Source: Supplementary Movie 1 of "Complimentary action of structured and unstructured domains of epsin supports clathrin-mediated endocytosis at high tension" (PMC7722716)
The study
The authors ask how epsin, a membrane-bending adaptor protein, takes part in clathrin-mediated endocytosis when plasma membrane tension differs. They use cultured retinal pigment epithelial (RPE) cells and change tension by osmotic shock or by controlling cell spreading.

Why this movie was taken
To follow individual epsin-containing clathrin-coated structures at the cell surface over time. The cell overexpresses epsin tagged with EGFP (green), so green marks where epsin is present; clathrin is not shown. Imaging is SIM-TIRF, a super-resolution method that sees only the thin layer next to the coverslip, so a structure that leaves this layer or comes apart is lost from view. Single panel, 100 frames. The printed clock runs from 00:00 to 04:07, read here as min:s, or about 2.5 s per frame; the methods give 5 s for one of the two microscopes used, so the interval is not certain. Scale bar 1 µm. The osmotic condition is not stated for this movie. Faint fine background texture may be from image reconstruction.

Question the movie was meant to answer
How do individual epsin-labelled structures differ in shape, arrangement and persistence, and how do they change over time?

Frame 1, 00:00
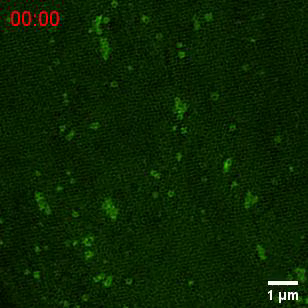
The basal membrane of this RPE cell carries many epsin-containing endocytic sites at once, in at least two forms. Clathrin-coated pits normally start as small assemblies of adaptors and clathrin on PI(4,5)P2-rich membrane, grow, bend inward and are cut off by dynamin, usually within a minute or two. Epsin binds PI(4,5)P2 through its ENTH domain, which inserts an amphipathic helix into the bilayer, while its long disordered tail binds clathrin and AP2. It could therefore help bend membrane where high tension resists bending, which is the idea the study tests.

Here epsin-EGFP marks isolated spots and small rings roughly 0.2 µm across, a size that fits single coated pits. A ring could mean that epsin is concentrated at the rim of the coat, or that a domed coat is seen in projection; without a clathrin channel I can't separate these. Epsin also fills irregular patches up to about 0.8 µm long, far too large for one pit. The close-up shows uneven, lumpy signal within one, so such patches are probably flat clathrin plaques or crowded groups of pits. Their lifetimes are still unknown; the coming frames should show whether rings turn over while patches persist.

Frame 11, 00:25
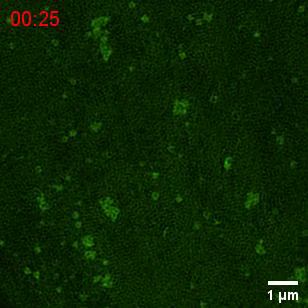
Epsin turns over at many small sites, while most large patches stay in place and are remodelled. Two spots beside the central patch are lost within about 12 s, and a small ring farther from it fades by about 20 s. Either these pits budded and left the evanescent field, or their coats disassembled; epsin alone can't separate the two. Another site goes the other way, from a faint disc to a clear ring, as if epsin were collecting at the edge of a growing coat or the coat were doming. Its neighbour shifts about 0.35 µm between 00:05 and 00:15, through an elongated form. That is more than the width of one ring, so it either moved or was replaced by an adjacent pit.

The central patch now resolves into epsin-rich walls around darker centres. This favours packed, ring-like subunits, probably pits or plaque edges, over a uniform sheet. The upper patches expand toward each other and join into one strip by 00:25, while one at lower left shrinks by roughly a quarter, so persistence doesn't mean a fixed structure.

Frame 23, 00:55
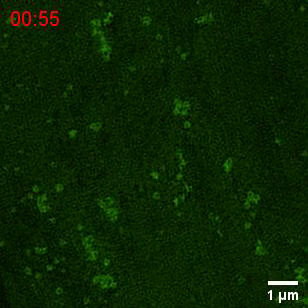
Epsin is now building up at new sites while the larger patches persist and are rearranged. Below the central patch, where there were only a few isolated spots, epsin gathers from about 00:40 into an irregular chain about 1.7 µm long. That is fast for one coat to grow, so several pits probably nucleated close together, or an epsin-bearing membrane moved into the evanescent field. Its ragged segments may partly reflect movement during SIM acquisition.

Single sites also mature: a faint spot just below the central patch becomes a clear ring, and an elongated smear at left compacts into one, consistent with growing or doming coats. Other small sites vanish, yet a spot and a ring left of the chain last the whole 30 s, so not all small structures are short-lived.

Two neighbouring lower-left patches join from about 00:40, whereas the right-hand patch opens into distinct small rings. This supports packed, ring-like units that can be added or lost separately.

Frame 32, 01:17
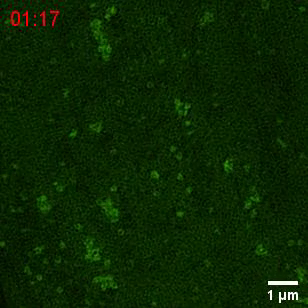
Epsin now leaves many small sites within seconds to tens of seconds, while most large patches outlast them. The chain below the central patch breaks up from about 01:00, leaving separate spots and small rings by 01:17. That favours several neighbouring pits, briefly crowded together, over one long coat or membrane tubule, though a transient link between them isn't excluded.

The ring left of the chain stays clear until about 01:05, then fades by 01:15. It was therefore a longer-lived pit but not a permanent one, and budding or uncoating could explain its loss. The spot above it remains and broadens into a ring-like form. Near the lower-left patches, a faint site present from about 01:00 becomes a distinct ring by 01:15, the same spot-to-ring sequence as before.

The central patch opens into a few lobes, and the right-hand patch thins slightly, so their epsin is probably lost unit by unit. In contrast, a bright elongated structure near the upper edge, about 0.4 µm long and present since the start, loses nearly all its epsin between 01:12 and 01:17. Such an abrupt, whole-site loss would fit uptake or coordinated disassembly; epsin alone can't say which.

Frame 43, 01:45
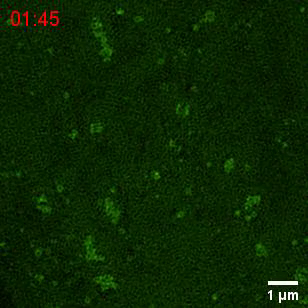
Epsin is now lost from most remaining sites of the former chain, while the large patches are remodelled in opposite directions. One chain site condenses from a broad spot to a compact one by about 01:30 and is gone by 01:35. A spot below it dims at about 01:27, but a ring stands there by 01:35 and fades again by 01:45, so a second pit may have formed at almost the same place. At the chain's upper end a small cluster keeps its epsin and changes shape, whereas the ring just below the central patch is lost by 01:30. The long-lived spot to the left, ring-like at 01:17, becomes compact yet persists. Epsin therefore doesn't only go from spot to ring; compaction could reflect a narrowing coat or neck, or partial loss of epsin.

The central patch loses about 30% of its signal by 01:30 and ends as a broken rim around a darker centre. The right-hand patch, which had thinned slightly, instead gains about a third, with small spots standing beside it by 01:30. Patches can thus both lose and regain epsin, probably through local recruitment of new units, though signal alone doesn't show whether clathrin follows.

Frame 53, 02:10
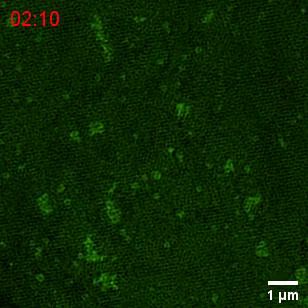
Epsin is being recruited again, both at new small sites and within patches that had been losing it. From about 01:47, weak spots appear between the long-lived spot and a site beside the elongated patch that has held epsin since about 01:12; together they make a loose arc, still present at 02:10. Several pits therefore probably nucleated close together. Epsin also returns, from about 01:45, where the ring left of the former chain had been lost by 01:15-01:20, and grows into a clear spot by 02:10. Return to one place after about 30 s suggests a favoured site. The long-lived spot broadens within 5 s and is a clear ring by 02:05, so after its earlier compaction epsin's arrangement looks reversible, or new pits form there too. Well below it, a faint spot present by 01:55 is a small ring at 02:10, the familiar spot-to-ring sequence.

The central patch regains about a third of its signal and becomes a denser cluster, so its earlier loss was not final disassembly; its striped texture is partly reconstruction. The two lobes of the far-left patch close up, while the right-hand patch loses its satellite spots but keeps its body. Patches may therefore be stable membrane domains, rich in adaptors or PI(4,5)P2, that repeatedly exchange epsin.

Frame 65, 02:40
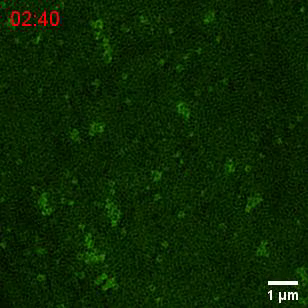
Small sites near the lower-left patches mostly lose epsin over this interval, while every large patch holds its place and is reorganised internally. The arc of weak spots fades from about 02:25, but its members differ in age. The middle one is gone by about 02:38 after some 50 s, whereas the one beside the elongated patch, occupied since 01:12, splits into two weak spots and is only dimming at 02:40. Both durations are within reach of normal coated pits. The long-lived ring beside them stays.

A ring next to the far-left patch shrinks to a compact spot by about 02:30, then weakens by 02:40. This ring-to-spot-to-loss order would fit a coat narrowing at its neck before scission, but uncoating from the edge inward would look similar. In contrast, epsin returns by about 02:20 just above the lower-left patch, within about 0.2 µm of where a small site held it from 00:05 until about 01:40. After some 35 s without signal, this suggests another favoured place for nucleation rather than one continuous pit.

The elongated patch keeps its outline while its inner loops shift, and the lowest patch separates into two lobes. Subunits probably exchange epsin within a stable domain, though the finest loops approach reconstruction noise. The central patch narrows but stays filled, so its recovery was not just striping.

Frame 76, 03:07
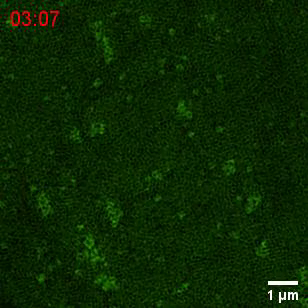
Epsin keeps cycling through small sites while the large patches hold their positions and are rebuilt from within. The site above the lower-left patch, reoccupied since about 02:20, is a clear ring from about 02:45 to 03:02, then tightens into a compact spot by 03:07. A ring farther below also becomes compact. Both would fit coats growing and then narrowing, but neither site is lost here, so scission isn't shown.

The long-lived ring right of the elongated patch weakens at about 02:55, is a clear ring again by 03:02, and becomes an irregular cluster by 03:07. That favours successive or neighbouring pits at one favoured site over a single pit.

The lower-left patch loses its broad base and becomes a slanting row of ring-like units, while the two lobes of the lowest patch rejoin, so their separation was temporary. Near the upper edge, the structure that emptied abruptly at about 01:17 now holds epsin again: it is an elongated spot at 02:52, opens into a broad ring at 03:02 and keeps its signal at 03:07. Even a site that lost nearly all its epsin can therefore be rebuilt, probably by fresh recruitment to the same piece of membrane.

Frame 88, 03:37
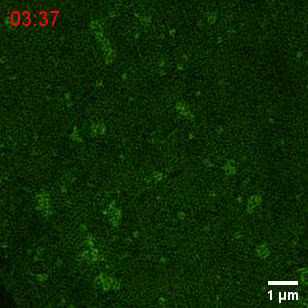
Epsin keeps leaving some small sites one at a time while the large patches hold their ground, but persistence doesn't divide them cleanly. The spot just above the far-left patch fades between about 03:17 and 03:27, and a second one to its right weakens by about 03:32. The site above the lower-left patch, compact at 03:07, instead keeps its epsin: it stays compact to about 03:27 and is a small disc or ring at 03:37. After more than 75 s of continuous signal it has gone from spot to ring to compact spot and part of the way back, so compaction here did not lead straight to budding. Successive pits at one place, or a stalled coat that exchanges epsin, would explain this better.

Below the elongated patch, a new spot appears at about 03:22 and strengthens by 03:37, while the ring left of the former chain dims by 03:35. The lower-left patch regains its broad base by about 03:12 and keeps a triangular outline, so its slanting row was a temporary arrangement. The two patches above it also keep their places while their inner loops change. Epsin is probably exchanged within stable domains, although the finest loops are close to reconstruction noise. The compact site below and to the left alternates between tight and broader forms, without a clear one-way sequence.

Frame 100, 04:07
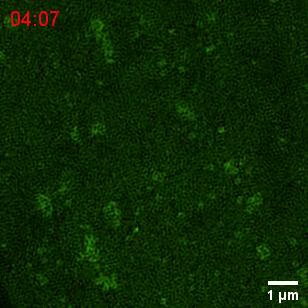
Epsin keeps exchanging at small sites to the end of the movie, while most large patches remain as domains that change shape. A faint ring in the upper right-central area, occupied since about 02:40, tightens into a bright compact spot by 03:55 and is still there at 04:07, again consistent with a coat narrowing, but without the loss that would suggest budding. Another isolated spot higher up brightens at about the same time, while one nearer the upper strip is lost by about 04:02.

The spot that arose below the elongated patch at about 03:22 is a broad disc until 03:57, dims, then stands out as a sharp bright spot in the last frame, displaced by about 0.13 µm. A coat collapsing to a point or a fast-moving epsin-bearing structure could explain this; its dark fringe suggests motion during SIM acquisition, and with no later frame I wouldn't call it scission. The long-lived site right of the elongated patch ends as a weak ring.

The lower-left patch narrows from a triangle to an upright column whose core brightens while its total signal hardly changes, so epsin is redistributed rather than lost. The elongated patch weakens and thins at its lower end, leaving a ring-like upper part. The central patch dims slightly but keeps its area and slanting shape. Over four minutes, patches behave most like long-lived domains hosting transient epsin-bearing units, though clathrin and cargo uptake remain untested here.

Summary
Epsin binds PI(4,5)P2, clathrin and AP2, so EGFP-epsin marks probable clathrin-coated sites, though clathrin and cargo were not imaged. From 00:00 the RPE cell's basal membrane holds small spots, rings about 0.2 µm across and much larger patches. Small sites gain and lose epsin throughout: of about 150 episodes that began and ended during the movie, roughly half lasted 20 s or less, yet about 20 small sites held epsin for over two minutes. A chain below the central patch gathers from about 00:40 and has largely gone by 01:45, so it probably consisted of neighbouring pits. One site above the lower-left patch holds epsin until 01:40, regains it by 02:20, becomes a ring, compacts by 03:07, but is still there at 03:37, so compaction did not mean budding.

Most patches outlast these sites but are rebuilt internally. The central patch loses about 45% of its starting signal by 01:30, recovers to about 80% by 02:25 and ends near 65%. A structure near the upper edge empties within 5 s at 01:17 and refills from about 02:35. Reconstruction noise rises by about a fifth, so late weak losses are less certain.

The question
The movie answers this partly. Epsin structures differ clearly in form: at 00:00 and 00:55 isolated spots and rings sit among irregular patches containing ring-like subunits. High-resolution work in other mammalian cells places epsin at the edge of clathrin lattices (PMC9576739), which fits rings, but is not tested here. Persistence also differs, since the upper, far-left, elongated and right-hand patches are recognisable from 00:00 to 04:07, while many small sites change. The division isn't strict: a few isolated sites also last the whole movie. The movie's description lists abortive, productive and stalled pits; brief episodes would fit the first and persistent sites the last, but abortive and productive lifetimes overlap (PMC7192580), so individual sites can't be assigned from epsin alone. Sites go from spot to ring, but also back. Budding, uncoating and the effect of tension remain unresolved, and all lifetimes would double if frames were 5 s apart.

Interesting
1. Epsin returns to the same small sites. The ring left of the former chain is lost by 01:20 and back from 01:45, and the site above the lower-left patch does the same. Across the field, about 25 of 181 new episodes start within 0.15 µm of one that ended at least 20 s before, against about 9 expected by chance. This could mean nucleation hotspots, although weak sites may sometimes have been dropped and found again. Test: image endogenously tagged epsin and AP2 with a PI(4,5)P2 probe.

2. Patches can grow and join. The two upper patches form a continuous strip by 00:25 that lasts to 04:07, and a small site at left roughly triples in area, to about 0.2 µm², by 02:10. Plaques may enlarge by adding neighbouring units. I am confident of the joining, not of shared clathrin. Test: two-colour clathrin imaging with correlative electron microscopy.

3. Several elongated patches, including the upper strip and the far-left patch, slant the same way, though the right-hand patch does not. Adhesions or actin could align them; flat clathrin lattices in other cells associate with integrin αvβ5 (PMC10225744). This is a guess from few patches. Test: co-image αvβ5 and actin, then use patterned adhesion.

